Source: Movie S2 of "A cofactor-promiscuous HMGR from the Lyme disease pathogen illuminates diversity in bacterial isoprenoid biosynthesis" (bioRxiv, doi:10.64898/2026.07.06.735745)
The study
The authors study HMG-CoA reductase (HMGR) of Borrelia burgdorferi, an enzyme of the mevalonate pathway, which makes IPP, a precursor of the lipid carrier used in peptidoglycan synthesis. They silence the hmgr gene (bb0685) with IPTG-inducible CRISPR interference and examine the cells; they also study the purified enzyme.

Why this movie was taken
It shows the induced condition; a companion movie shows the same strain uninduced. Strain CJW_Bb662 (B31 K2 background, carrying the CRISPRi plasmid) was grown with 100 µM IPTG in liquid culture until day 2, then spotted on a BSK-II 3% agarose pad containing IPTG and filmed at 37°C. The high agarose concentration was chosen to limit cell movement. Single panel, phase contrast, no fluorescent marker; cropped and drift-corrected. One image every 5 min; the printed clock (hh:mm) runs from 00:00 on the pad, not from IPTG addition, to 23:10. Scale bar 5 µm. The paper does not identify the dark clumps in the first frame.

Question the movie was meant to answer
How do the shape, growth and movement of B. burgdorferi cells behave over time while hmgr is silenced?

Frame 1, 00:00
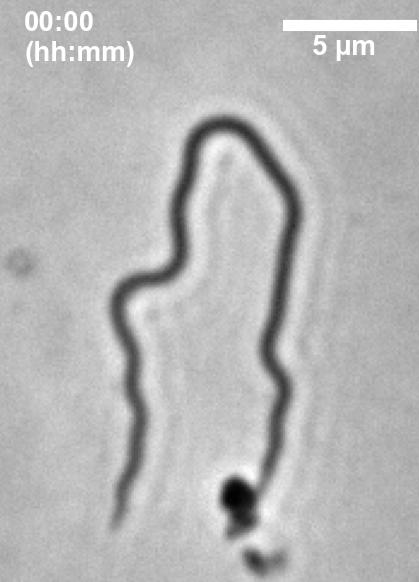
The system is a single *Borrelia burgdorferi* spirochete, a long, thin bacterium. Known from other work, its flagella lie in the periplasm, anchored near both poles and wound around a flexible peptidoglycan-walled cell cylinder. They push the cell into a flat wave and drive its swimming, so wall, shape and motility are mechanically coupled. New peptidoglycan is inserted in discrete zones, notably at midcell, where the cell later divides [PMC13393453]. Each wall subunit crosses the membrane on a lipid carrier built from IPP, which the mevalonate pathway supplies through HMGR. Silencing hmgr should therefore starve wall synthesis, though only as existing enzyme and lipid are diluted or used up.

After two days of IPTG, the cell is still an intact filament with even phase density and tapered ends, with no bulge or lysis. It traces roughly 33 µm, about the length at which an uninduced cell of this strain divides in the companion movie, so it may simply be close to division; it could also be growing without dividing, and no constriction is resolved. Waves persist along both arms, whereas the middle is smoother, somewhat thicker and sharply bent, perhaps an early sign of an altered wall there or just how the cell settled on the agarose. The dense clumps by one pole are unidentified. One frame cannot show growth or movement.

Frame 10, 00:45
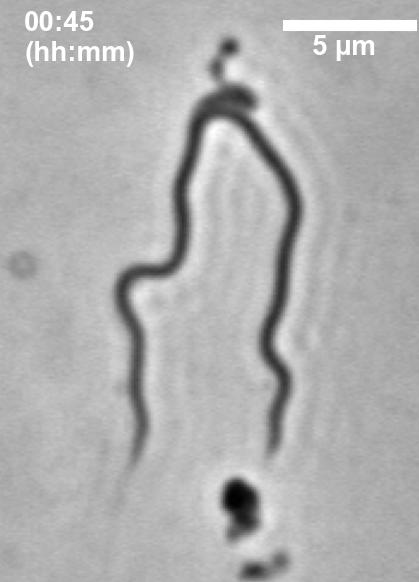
Midcell gives way at the sharp bend, either by separating into two cells or by folding a hairpin of cell body outward. The cell held its shape until 00:20. At 00:25 a dense extension, with small beads beyond it, points outward from the bend; by 00:30 it has bent over into a short blunt arm about 2 µm long, continuous with one half. Both outer poles draw back meanwhile, and the pole-to-pole path falls from about 33.5 to 30 µm. Two daughters sliding past each other would hide that length in an overlap, as happens when the uninduced cell divides, and the thick, dark shoulder beside the bend fits this. A 2 µm hairpin would use up a similar length without any division, and no constriction was visible beforehand. Flagellar thrust or release of bending stress could drive either.

A faint line now runs along one pole's former path and a little beyond, perhaps a groove in the agarose or drawn-out outer membrane. Movement then slows, with the new arm settling against the bend by 00:45, though one distal arm still changes its wave. The beads' origin is unknown. Separation is possible but not shown, so this does not yet tell us whether hmgr silencing has blocked division.

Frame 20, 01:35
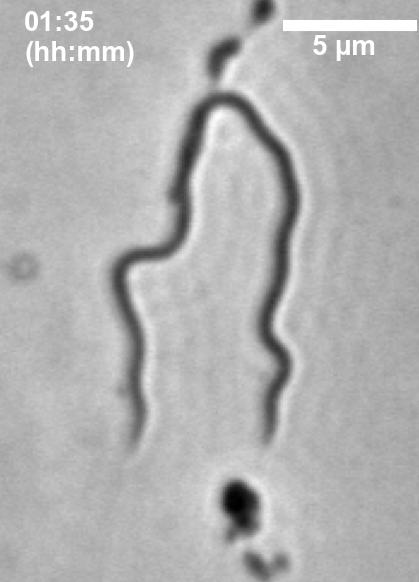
The two halves may be daughter cells pressed together, but the junction still doesn't settle it. By 00:55 a free end had appeared along one arm about 3 µm past the bend, and the doubled width leading to it persists to 01:35, as overlapping daughters would look. Both outer poles hardly moved as it appeared, so that end probably shifted sideways or into focus from a hidden overlap rather than sliding 3 µm.

Between 01:30 and 01:35 the blunt, dense arm stops lying along the bend, leaving a smooth curve, while a short curved body, again with a bead beyond it, points outward from the same place much as it did at 00:25. The same body has probably swung back upright on a narrow, faint neck. That would explain why neither outer pole moved outward, as a withdrawing daughter's should. The neck is barely resolved, so a shed fragment or attached debris remains possible, and the arm's reading as a daughter's end is less secure.

The distal wave still flexes slightly, probably from flagellar torque, but agarose grip or adhesion limits travel. No clear elongation or wall failure is visible.

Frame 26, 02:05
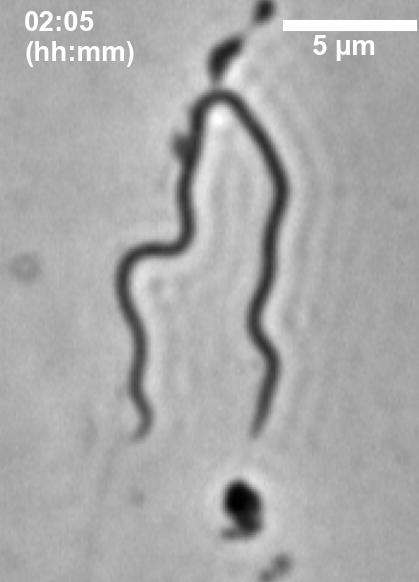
Both arms are still bending actively, so the cells keep motor function and a flexible wall, but they gain no ground. The longer smooth arm shifts inward as its bends redistribute, mainly after 01:45, and the opposite pole curls progressively into a small hook. Flagellar torque probably works here against agarose grip, though relaxing elastic stress could add to these slow shifts.

Beside the midcell bend, the paired region shortens. Its free end fades from about 01:45, and by 02:05 a small blurred knob projects about 2 µm closer to the bend, leaving the arm below at single thickness. One daughter may have withdrawn its end, but neither outer pole moved outward to match. Lifting or curling of the end out of focus is therefore as likely; an attached fragment also remains possible, so completed division is still unproven.

A faint line beyond the hooked pole is unidentified. Neither filament shows clear elongation, bulging or lysis.

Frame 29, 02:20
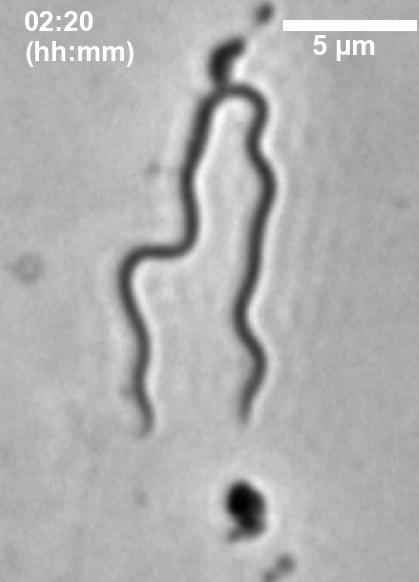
Flagella are probably imposing a wave on a part of the cell that had been smooth. Between 02:10 and 02:15 the nearly straight stretch beside the midcell bend buckles into a new undulation, which then changes little. Its crests lie about 3 µm apart, close to the wavelength known for *B. burgdorferi*'s flat wave, which favours flagellar torque over passive buckling. The same arm's pole draws in by roughly 0.5 µm, so the new bend can be explained by redistributed length without growth. That this region bends readily weakens the earlier suggestion of a locally altered wall. The opposite pole's hook partly opens, so that curl was reversible.

The knob thins to a faint spike by 02:15, leaving only a weak speck about 1 µm away at 02:20. Attached material may have come loose, or a cell end may have settled flush: the doubled width persists near the bend and now tapers smoothly into the single filament. This fits an overlapping daughter pole without proving completed division.

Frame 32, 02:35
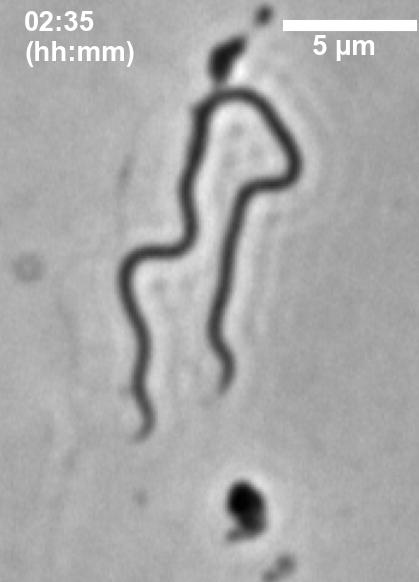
The arm that had recently begun undulating now drives itself sideways, which shows its flagella probably still generate force while the agarose blocks forward travel. It changes gradually at first: its pole swings about 0.6 µm toward the partner arm and the bends beside midcell smooth out by 02:30. Then, within one 5-min interval, its pole retreats about 1.1 µm and the stretch near midcell swings outward into a sharp step. The arm's traced length stays near 13–14 µm, so the step comes from redistributed length rather than growth. Thrust from the pole toward an anchored midcell would probably buckle the arm this way. The earlier undulation was therefore transient, and its spacing is weaker evidence for a flagellar wave over buckling than I suggested.

The other arm hardly moves apart from its tip re-hooking. A small nub has reappeared at the thickened shoulder, perhaps a daughter's end, but separation remains unproven. The wall withstands this bending without visible bulging or lysis.

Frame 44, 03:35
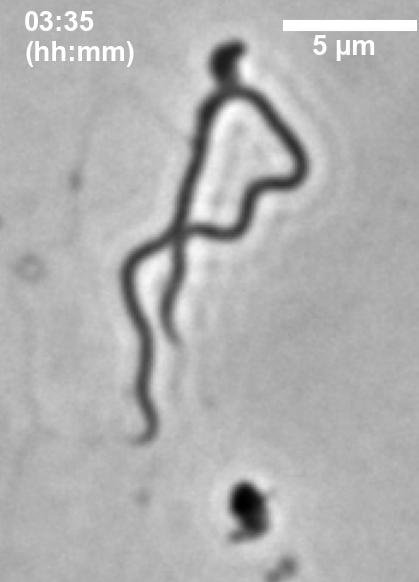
The same arm keeps folding: its pole creeps back about 2.5 µm toward midcell, and a second step forms beside the first, so its flagella are probably still pushing it against a midcell held in the agarose. This hour's movement is mostly gradual, unlike the earlier sudden jump, and briefly reverses when the pole re-extends by about 0.5 µm at 03:00. Traced length stays near 14 µm, so growth is not resolved.

Folding brings the arm against its partner. Their corners nearly touch at 02:55 and form an X by 03:00. Two bends meeting corner to corner would draw this figure without the arms passing over each other; a slight overlap is also possible, and neither implies fusion or branching. The contact then persists while the partner's upper stretch straightens, suggesting pushing or adhesion between the surfaces.

The partner's outer pole barely moves. The shoulder nub is no longer distinct, so separation stays unproven. The dense body beyond the midcell bend curls over but remains attached or closely apposed; its origin is unknown. Neither arm shows bulging or lysis.

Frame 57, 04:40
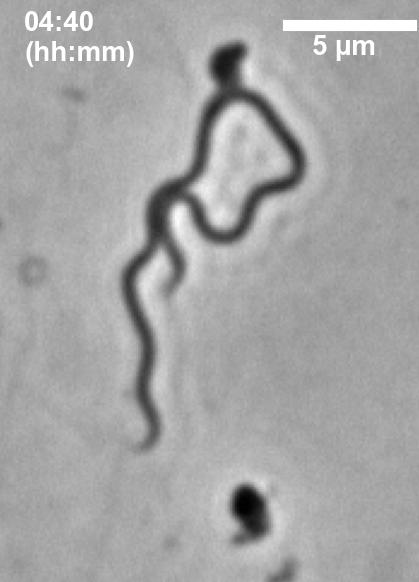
The arms have gone from touching at one corner to lying side by side for about 2 µm, after a brief back-and-forth that probably reflects working flagella. The corner contact holds until 04:05. At 04:10 the folding arm's pole has jumped back about 1.4 µm and the arms are zipped together; by 04:15 most of this has been undone and the corner contact has returned; by 04:20 the arms lie side by side again, and this time they stay so. A purely passive release of bending stress or surface adhesion should not reverse like that, though adhesion could hold the final pairing. The paired stretch fits two bends meeting without crossing, as suggested earlier, though a crossing hidden in it isn't excluded.

The folding arm stays active: its tip swings round to curl the opposite way by 04:40, while its step beside midcell rounds into a smooth bend. Its traced length is unchanged within error, so retreat again means folding. The partner's distal half stays nearly fixed, probably gripped by agarose, apart from its tip unhooking and re-hooking.

The dark, thick stretch forks into two arms of normal width, so it is better read as paired cell bodies than a bulge. No lysis or division is visible.

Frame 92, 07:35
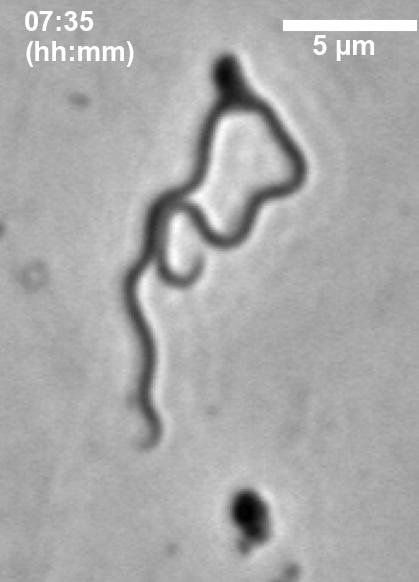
The folding arm still bends actively at its free pole, then goes quiet. By 05:10 its tip has straightened along its partner; by 05:20 it has swung outward and turned back toward its own base. It curls into a nearly closed ring at 05:50 and settles as an open hook by 06:10. Flagella near that pole probably drive this, with relaxing elastic stress as an alternative. From then on the hook and the rest of the arm barely change, so the tip may be wedged or gripped, or the motors may be weakening; lost motility cannot be told from trapping.

The arm still traces about 15 µm, unchanged within error. The uninduced cell in the companion movie lengthened from about 28 to 33 µm in its first 2 h 15 min on a pad, so growth here is probably slow or stopped. This fits limited wall precursor; pad stress is a weaker explanation, though one control cell cannot exclude it.

At midcell, the dense body has lost its curl and become compact. By 07:35 the bend beneath it flattens and their junction broadens, through tighter apposition or perhaps local envelope swelling. No lysis or completed division is visible.

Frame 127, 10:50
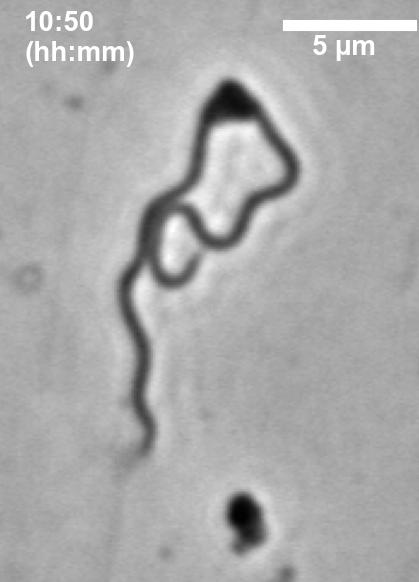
The dense midcell body and the bend beneath it are merging into one broad swelling, while the rest of the filament is nearly still. The knob shortens gradually and its neck widens until, by 10:50, a solid wedge about 2 µm across joins both arms. Its projected area changes little, so this looks more like redistribution than clear enlargement.

The body is therefore more likely part of the cell envelope than the attached debris I allowed earlier. A weakened wall would let turgor and membrane tension round out the folded region. Midcell is a major wall-growth zone, and depleting the elongation proteins MreB or RodA makes this species bulge mainly at midcell [PMC7851697], so precursor shortage after hmgr silencing is plausible. A coiled end packed under a shared outer membrane could look the same. The uniform density argues against lysis so far.

The partner's outer pole unhooks by about 07:55. The folding arm's hook is mostly steady, but at 10:45 its tip straightens and swings across to touch its own arm, then is hooked again at 10:50. Such a quick reversible flick suggests that flagella at that pole still work. Neither arm clearly elongates.

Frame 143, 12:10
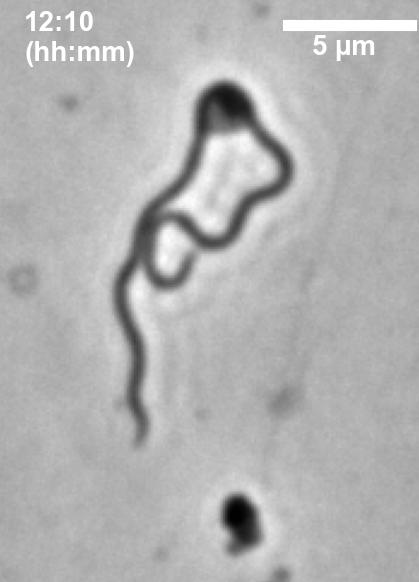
The midcell swelling abruptly changes from a solid wedge into a rounded dome, so its envelope has probably given way to turgor and membrane tension. From about 11:15 its apex draws out into a small nipple, which persists to 11:55. By 12:10 this has been absorbed into a smooth dome about 2 µm across. The projected area is now visibly larger, and a paler pocket lies between one arm's base and a dense cap.

That arm seems to continue as a rim around the pocket. A bent cell cylinder inside a distended outer membrane would look like this, with dilute periplasm filling the pocket; this favours the shared-membrane idea over a uniformly filled bulge. Local dilution or loss of cytoplasm could also lower the density. Loss of wall strength after hmgr silencing fits, but isn't proven.

The folding arm's tip turns inward by 11:05 and outward again by 12:10, so the hook is not rigidly fixed; motors or elastic stress could move it. The arms keep their width and density, so there is no whole-cell lysis.

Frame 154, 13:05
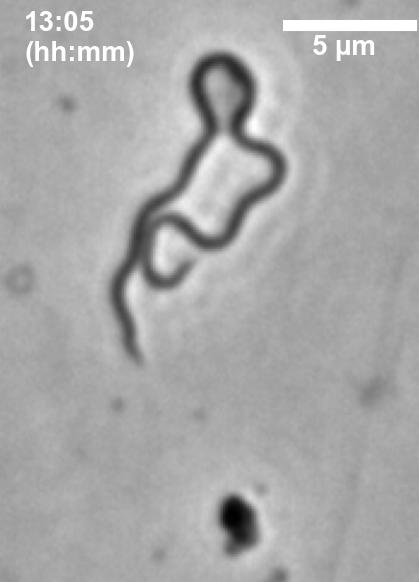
The midcell swelling opens into a loop of cell body, which suggests the dense cap was mostly a tightly folded cell cylinder rather than a wall ballooning under turgor. Two quick steps do this, by 12:40 and again by 13:05. In each, the partner's outer pole slips toward midcell along its own track, about 3 µm in all, while the loop lengthens and the cap shrinks to a side patch, then disappears. The partner's body is probably being drawn into the loop as bending stress relaxes, or driven there by its flagella.

The loop keeps near-normal width and surrounds an evenly grey interior, darker than the agarose between the arms. Outer membrane stretched across the loop around dilute periplasm would explain this, and its tension could pinch the neck. This weakens my 12:10 case for lost wall strength. No division gap is visible, making earlier separation doubtful.

The folding arm's hook still flexes. No elongation is evident.

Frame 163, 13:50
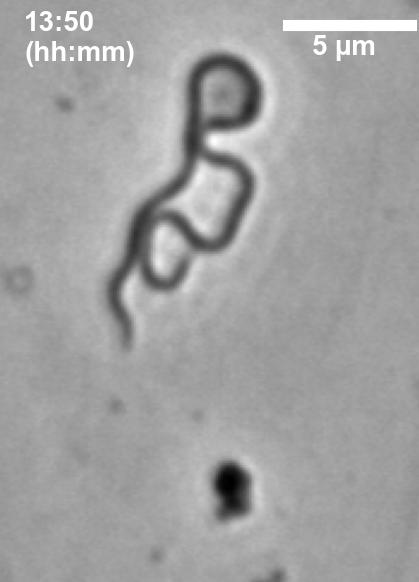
The loop at midcell closes at its neck in one quick step, probably a mechanical snap. Between 13:10 and 13:20 the folding arm's shoulder swings inward by about 1 µm and its base presses against the partner. The partner's outer pole slips about 0.6 µm further toward midcell, and the loop rounds from a pear to a nearly closed ring. Both arms have thus probably fed length into the loop, with no need for growth. The ring then barely changes to 13:50, as if it has reached a stable shape.

The loop's interior stays darker than the space between the arms, which still fits outer membrane stretched across it. Tension in that membrane could draw the neck shut, though flagellar thrust or elastic recoil of the cell cylinder are alternatives. The contact is too dark to show whether the body turns sharply there or two cell ends abut, so division remains unresolved. A denser stretch persists on the loop's outer side, so the folded body may not have opened as fully as I said at 13:05. Neither lysis nor growth is evident.

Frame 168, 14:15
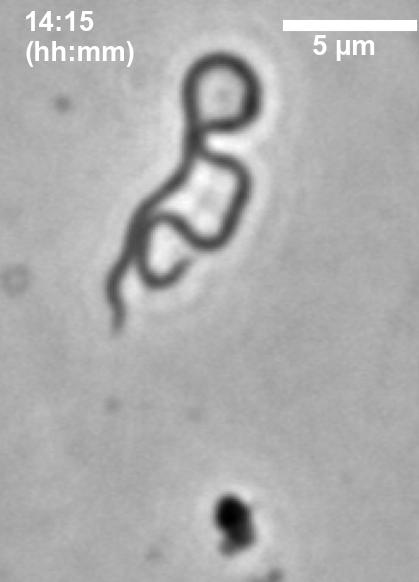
The partner arm still seems to feed its length into the midcell loop. Its outer pole draws back by about 0.6 µm, mostly after 14:00, and its tip flicks sideways at 14:10 before straightening. The loop's flat side then bows outward by 14:15, leaving a rounder ring. Elastic recoil of the bent cell cylinder or tension in a surrounding membrane could favour this rounding, and flagellar torque at the pole probably accounts for the flick. No new cell material is needed. The folding arm's hook also opens slightly, so its pole is still mobile.

The loop's interior looks darker at 13:55–14:00, then paler, while halos throughout the field change with focus. This is no evidence of lost contents, and it makes the interior's greyness weaker support for a stretched outer membrane than I implied.

The dense clump shifts suddenly at 13:55 while the cell stays put, so it is evidently not firmly tethered to it. Division remains unresolved, and no lysis is visible.

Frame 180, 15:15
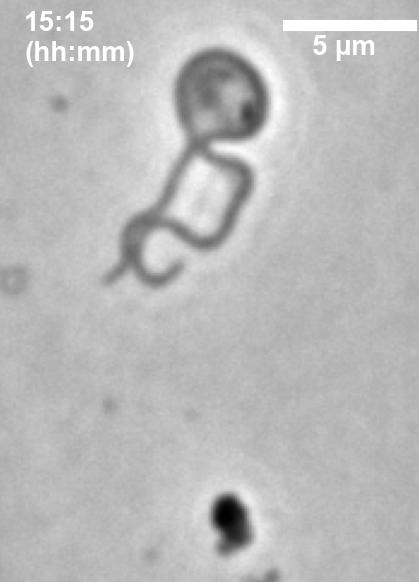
The midcell loop has probably ruptured internally: its cell cylinder seems to have lost integrity and spilled cytoplasm into a surrounding outer-membrane sac. Until 14:55 the partner's outer pole retreats by more than 2 µm and curls against the folding arm while the loop rounds into a ring, so more body is fed in and bending or membrane tension probably rises. Then, within one 5-min interval, the dark ring is gone: by 15:00 a grey, bounded, patchy disc has replaced it, which rounds to about 3.4 µm by 15:15. A dense spot at its edge may be condensed cytoplasm or a cylinder remnant.

Both arms turn paler in the same interval and keep fading, losing over a third of their phase contrast by 15:15, while small specks nearby keep theirs, so this is real loss of density rather than focus. Shared draining suggests continuous cytoplasm, hence an undivided cell, contrary to the early possibility of separation. The confined contents revive the stretched-membrane idea I had weakened; known round bodies of this species likewise hold folded cell body inside an outer membrane [PMC5387694]. Wall weakening from hmgr silencing is plausible, though sharp bending could also have broken it. The partner's tip springs free by 15:00, by residual motor force or recoil.

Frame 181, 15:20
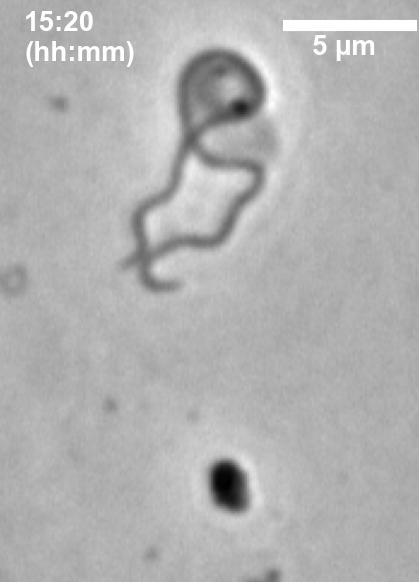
The cell cylinder has not wholly broken down at the loop: a dark strand of near-normal width again runs around most of it to the dense spot, then back to the neck. The disc was probably a membrane sac with the cell body pressed along its rim. Yet both arms remain pale, at about 60% of the contrast they had before the collapse, so a breach with lasting loss of cytoplasm is still the better reading than an intact cell merely changing shape.

The sac's near side has drawn inward, leaving a pale, faintly bounded bulge between the dense spot and the adjacent arm. Outer membrane bridging these segments, filled with dilute periplasm or leaked cytoplasm, would look like this. The dense spot sits at the sharp turn, so it may be a kink or condensed cytoplasm.

Both arms reshape within five minutes and the distal hook opens. Released tension probably let the body recoil, though residual flagellar torque could contribute. The separate clump moves about 1.3 µm independently, its nature still unknown.

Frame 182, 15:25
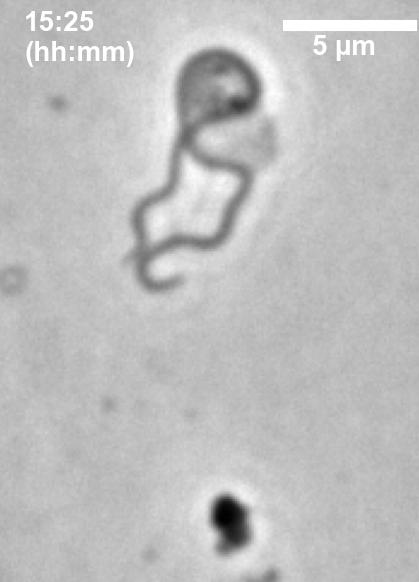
The midcell sac is probably gaining dense material inside it: the side of the loop nearest the neck turns from pale to patchy grey, and the dense spot becomes broader and less sharply defined. Condensed cytoplasm may be dispersing from that spot, or leaking through a local breach in the cell cylinder. A body segment tilting across the sac could look similar. The dark rim now blends into this grey interior on one side, so my 15:20 case for a continuous strand is weaker.

The pale bulge outside the loop persists, and the adjoining arm's shoulder slips about 0.5 µm inward, leaving the bulge's faint edge protruding beyond it. This supports a thin, low-density membrane pocket rather than turgid cytoplasm. The same arm's crossing tip shortens slightly or tilts out of focus, consistent with passive recoil; the arms otherwise stay continuous and pale. The separate clump moves back to its earlier place, independently of the cell.

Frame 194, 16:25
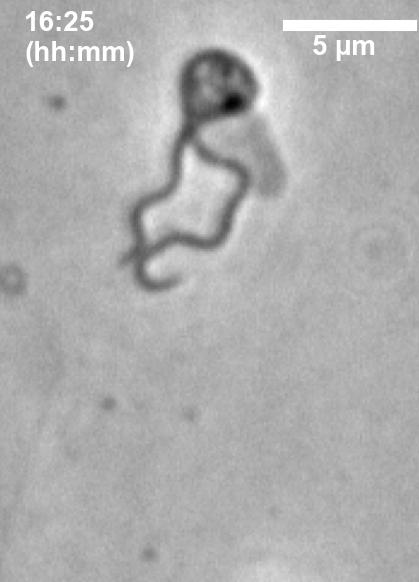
The pale pocket beside midcell extends into a blunt finger, probably outer membrane filled with dilute periplasm or leaked cytoplasm. It lengthens fastest between 15:45 and 15:55, slips past the adjoining arm's shoulder, gains about 1 µm in all and then slows markedly from about 16:05. Meanwhile the midcell sac becomes slightly smaller and its pale gap fills with patchy grey. Fluid and slack membrane may thus be passing from sac to finger, though no connection is resolved; osmotic inflow could also extend it. A finger this pale and smooth shows no sign of containing a cell cylinder.

The dense spot is again compact, so the broadening I read as dispersal at 15:25 was not lasting. Mottling now fills the sac, consistent with disordered cytoplasm or tightly folded cell body. Both arms keep almost their shape, and they stay as pale as after the collapse, with no sign of regaining their contents. The shape change is therefore local while the loss of density is not, and motility is now minimal. The loose clump leaves view, again independently of the cell.

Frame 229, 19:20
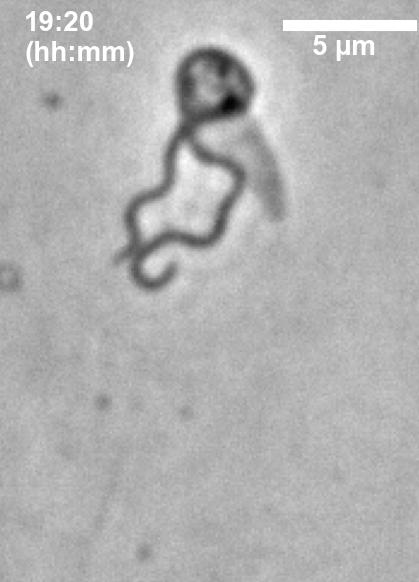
The pale pocket beside midcell is still being reshaped, in two stages, so the stall I noted from 16:05 was only a pause. First it spreads sideways: by 16:55 its round end has flattened against the adjoining arm's shoulder, and by 18:20 its outer corner has sharpened. Then, within one 5-min interval to 18:35, it narrows and shoots out into a tapered horn about 0.8 µm longer, which barely changes to 19:20. Longer but thinner suggests that existing membrane and fluid were redistributed rather than much added.

A fluid-filled membrane under even tension should round up, so the point implies local pulling or pushing. Adhesion to the agarose could do this, as could loose periplasmic flagella pressing on the outer membrane from inside, though none is resolved.

The sac keeps its size, mottling and dense spot, arguing against major drainage into the horn. The distal hook tightens by 16:40 and then stays put, from residual torque or recoil. Both arms stay continuous but paler than before the collapse at 15:00, by an amount that varies with focus, so lost cytoplasm has not been replaced. Neither arm elongates, so growth still appears stopped.

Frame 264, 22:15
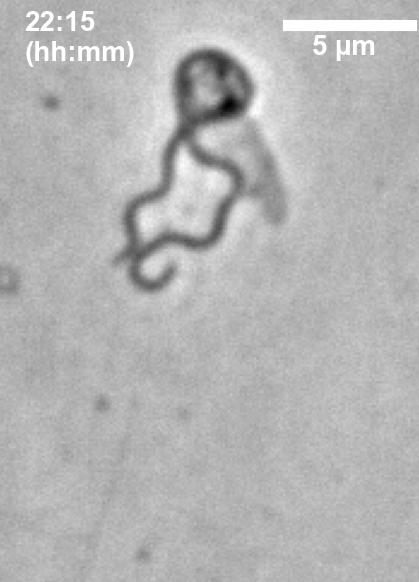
The pale pocket keeps yielding while the rest of the cell is nearly immobile. Between 19:50 and 20:20 its inner side spreads about 0.5 µm down the adjoining arm, turning the tapered horn into a broad web with a narrow, blunt finger. This stepped outline then persists to 22:15, with the finger's tip gaining little if any length. Membrane and fluid have probably shifted toward the arm, with no need for new material. Because even fluid tension should erase such a corner, its persistence supports a local hold, by agarose, adhesion to the arm or an unresolved internal strut such as loose flagella.

The arm's shoulder becomes slightly blunter, perhaps as the pocket presses on it. The sac, its dense spot, the hook and both poles stay put, so motility has essentially ceased, most simply because the cell lost contents at the collapse and is dead or dying, though trapping cannot be excluded. The arms stay continuous and pale, without elongation or division. Stalled growth fits hmgr silencing, but local envelope damage or pad stress could also contribute.

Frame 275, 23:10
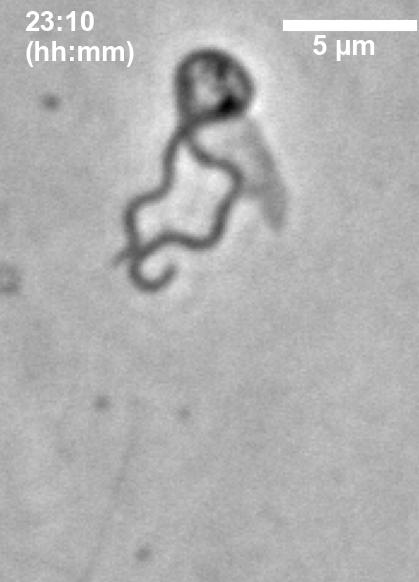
The pale pocket beside midcell is the only part of the cell still visibly yielding. Its finger creeps outward by roughly 0.3 µm and its blunt tip becomes more angular by about 22:50, with little change after that, so the outline I called persistent at 22:15 was still deforming slowly. The small gain needs only redistributed fluid and membrane. A sharpening tip again suggests local adhesion or an unresolved strut rather than even fluid pressure, although a slight tilt could exaggerate it.

The sac, its dense spot, the hook and both poles hold still to the end of the recording, so neither swimming nor flexing is detectable. The arms stay continuous but never regain the density they had before 15:00, so the cell has suffered a lasting envelope failure with partial loss of contents, and is probably dead, though nothing here reports viability. No elongation or division is resolved. The uninduced companion grows, divides and keeps moving over the same 23 hours, so the contrast fits wall-precursor shortage after hmgr silencing; with one field per condition, chance damage to this cell is not excluded.

